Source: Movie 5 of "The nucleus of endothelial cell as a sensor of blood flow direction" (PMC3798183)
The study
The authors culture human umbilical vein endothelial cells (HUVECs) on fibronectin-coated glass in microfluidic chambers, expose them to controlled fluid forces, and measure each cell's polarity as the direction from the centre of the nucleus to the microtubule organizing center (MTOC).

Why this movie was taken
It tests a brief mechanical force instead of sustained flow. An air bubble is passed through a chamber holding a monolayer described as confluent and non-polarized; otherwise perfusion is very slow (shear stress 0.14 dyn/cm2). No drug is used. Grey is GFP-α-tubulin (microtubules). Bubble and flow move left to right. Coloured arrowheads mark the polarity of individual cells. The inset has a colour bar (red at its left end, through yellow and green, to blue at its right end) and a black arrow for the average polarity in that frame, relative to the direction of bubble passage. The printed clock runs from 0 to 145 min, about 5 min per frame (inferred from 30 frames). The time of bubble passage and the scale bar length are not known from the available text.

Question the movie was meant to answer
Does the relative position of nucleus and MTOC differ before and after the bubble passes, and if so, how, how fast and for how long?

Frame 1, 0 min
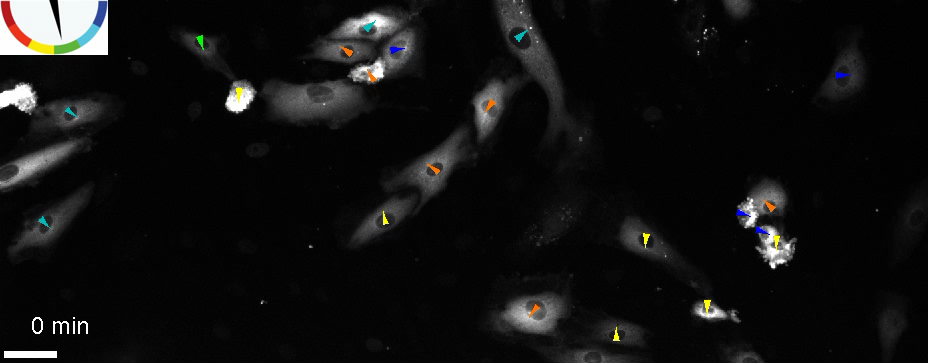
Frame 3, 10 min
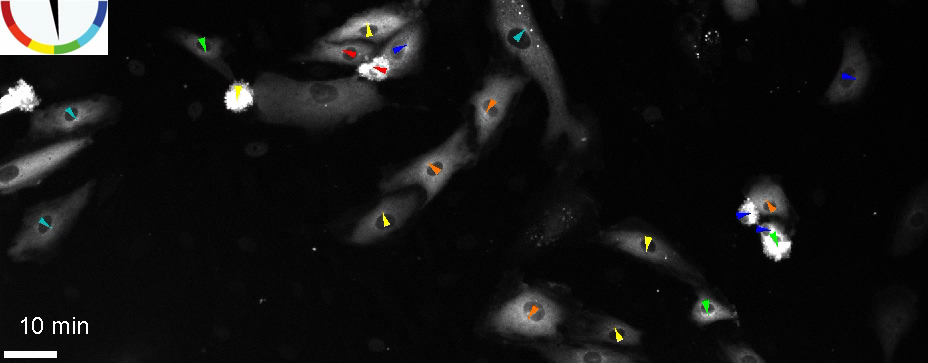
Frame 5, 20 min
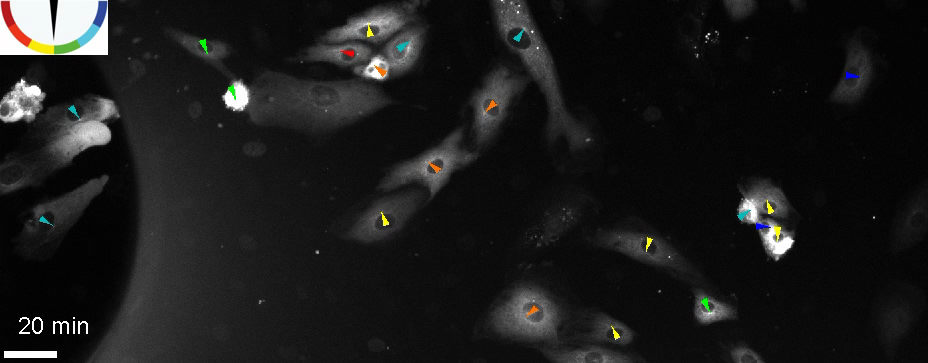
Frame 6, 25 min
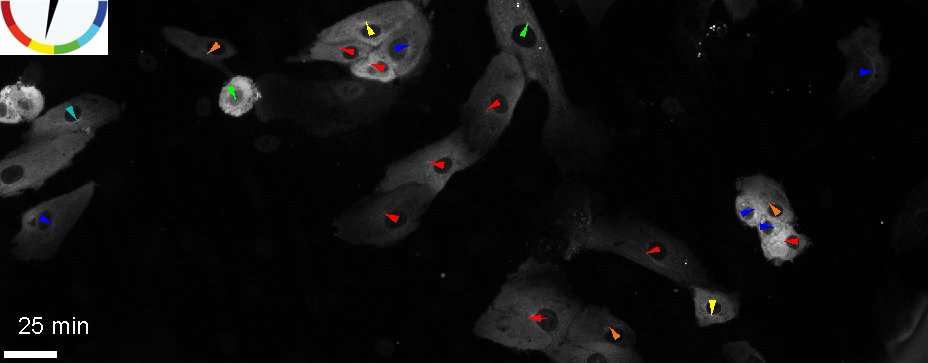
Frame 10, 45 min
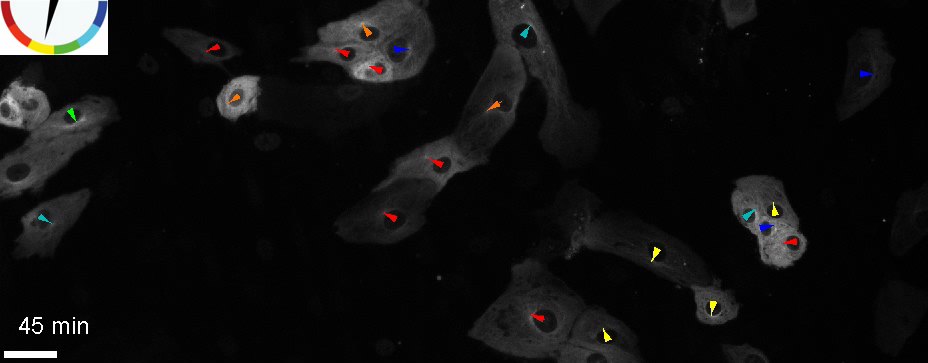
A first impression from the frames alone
Nuclei slip downstream past their MTOCs within one 5-min interval. Frames: between 20 and 25 min the axes of these cells tighten to nearly straight upstream. Nuclei shift downstream by roughly a third to half a nuclear width, while the axis tips shift much less. Knowledge: the nucleus is the largest, stiffest organelle, and MTOC centring usually takes longer. Inference: polarity may be set by passive displacement of the nucleus, with signalling needed only to hold it. The step is sampled once, so fast active transport remains possible.

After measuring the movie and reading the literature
Passing air bubble shoves endothelial nuclei downstream
When the front of an air bubble sweeps over cultured vessel-lining cells, 12 of 17 measurable nuclei jump forward between two frames, by about half a nuclear diameter or more in the four cells named; the source paper already reports this and explains it as passive mechanical displacement.

The nuclear step is real: it occurs in 4 of 4 named cells and in 12 of 17 measurable nuclei. What the movie cannot show comes first. It samples every 5 min, uses no inhibitor, and lets the MTOC be compared before and after in only two of the named cells. Cause is therefore inferred, and 'signalling only holds the polarity' is untested.

In frame 5 the front has just entered; by frame 6 it has crossed nearly the whole field. Between them the chain nuclei move downstream by 7 to 10 px and the broad cell's by 14 px (about 7 to 13 um; bar), or 0.55 to 0.88 of a diameter. Five nuclei step little: three ahead of the front and two at the left edge. Five unlabelled, arrow-free nuclei jump as well, and 12 of 14 displacements fan out with the curved front (Spearman 0.74, p=0.003). That argues against stage drift and annotation artefact. At the left edge, already crossed at frame 5, cell tips are pushed downstream in that frame and drawn back by frame 6, with little net nuclear shift. The effect is not uniform.

The arrows have fixed length, so they cannot show that MTOCs lagged. In raw pixels one MTOC moves 3 px against 7 for its nucleus, and another is unchanged within error. After correcting two tip errors, 13 of 21 arrows turn upstream, 2 turn the other way, 6 do not change.

Passive pushing by the moving interface is the best explanation, and it is the authors' own: text, Fig. 4 and the movie legend all state it, with 8 um mean displacement; mine is about 8.3 um over 14 nuclei. Drag and capillary squeezing are not separated.

A footnote I did not find in the paper's text: the bubble covers these cells until 60 to 65 min, and in 6 of 6 fitted cells the nucleus is about 1.4 times larger in outline, shrinking after exit; one unlabelled nucleus does not follow this. Five of six then slip upstream by more than 2 px. Later movement is mixed, so elastic recoil is a possibility, not a result.

The three other movies opened contain no bubble. Verdict: observation confirmed for the nuclei and limited for the MTOC; interpretation partly supported; already in the source paper; low interest.

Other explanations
1. Capillary or thin-film squeezing contributes, rather than shear drag alone (about 45% as major contributor; still passive). For: nuclear area 1.43-fold larger in 6 of 6 fitted cells at frame 6, 0.73-fold on exit. Against: squeezing alone does not explain direction; unlabelled n2 does not keep its enlargement and rises on exit (268, 230, 212, then 247 px, weak fit in frame 13).
2. Fast active transport (about 5%). For: 5-min sampling. Against: many nuclei at once, direction following the front, paper's under 5 s.
3. Whole-cell or stage shift (about 4%). Against: margins in place by eye. For, locally: whole cell tips shift transiently at the left.
4. Focus or optical change under air (about 4%). For: haze vanishes at frame 6. Against: steps differ by nucleus and fan out; dark and bright nuclei agree. No focus control exists.
5. Arrow artefact: true for the 'tips shift less' evidence, not for nuclei.

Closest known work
PMC3798183 (source, opened): same cells, movie, finding and explanation; nothing is left as new in the handed-in claim. What is left is only the nuclear enlargement under the bubble and partial slip-back on exit. PMC3473031 (opened in part): air bubble contact with HUVECs, mitochondrial and calcium responses, mentions mechanical deformation; passages read do not measure nuclear position or area. PMC11144885 (opened in part): review citing the source; describes the nucleus as exposed to shear. PMC5688853 (centrifugal displacement of nuclei): tried, not available, known only by title from a check's reference list.

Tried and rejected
Unconstrained nucleus fits jumped to cell edges and were dropped except for unlabelled nuclei; refits limited the search radius and were checked on overlays. Fits for up1, far right, no-arrow and the cut left-edge cell are not counted. A check returned nothing; rerun as a check. Arrow tips rejected as MTOC positions; hot-spot search weak in broad, mid and chain left before the front. Added after review: arrow count and left-cell test; L1 and L2 frame-5 fits are rough, so the left cells are judged mainly by eye. Excluding topA and topB raises the direction correlation to 0.92, but that is post hoc and not used. Late n4 and n2 areas not relied on, but n2 reported as contrary.

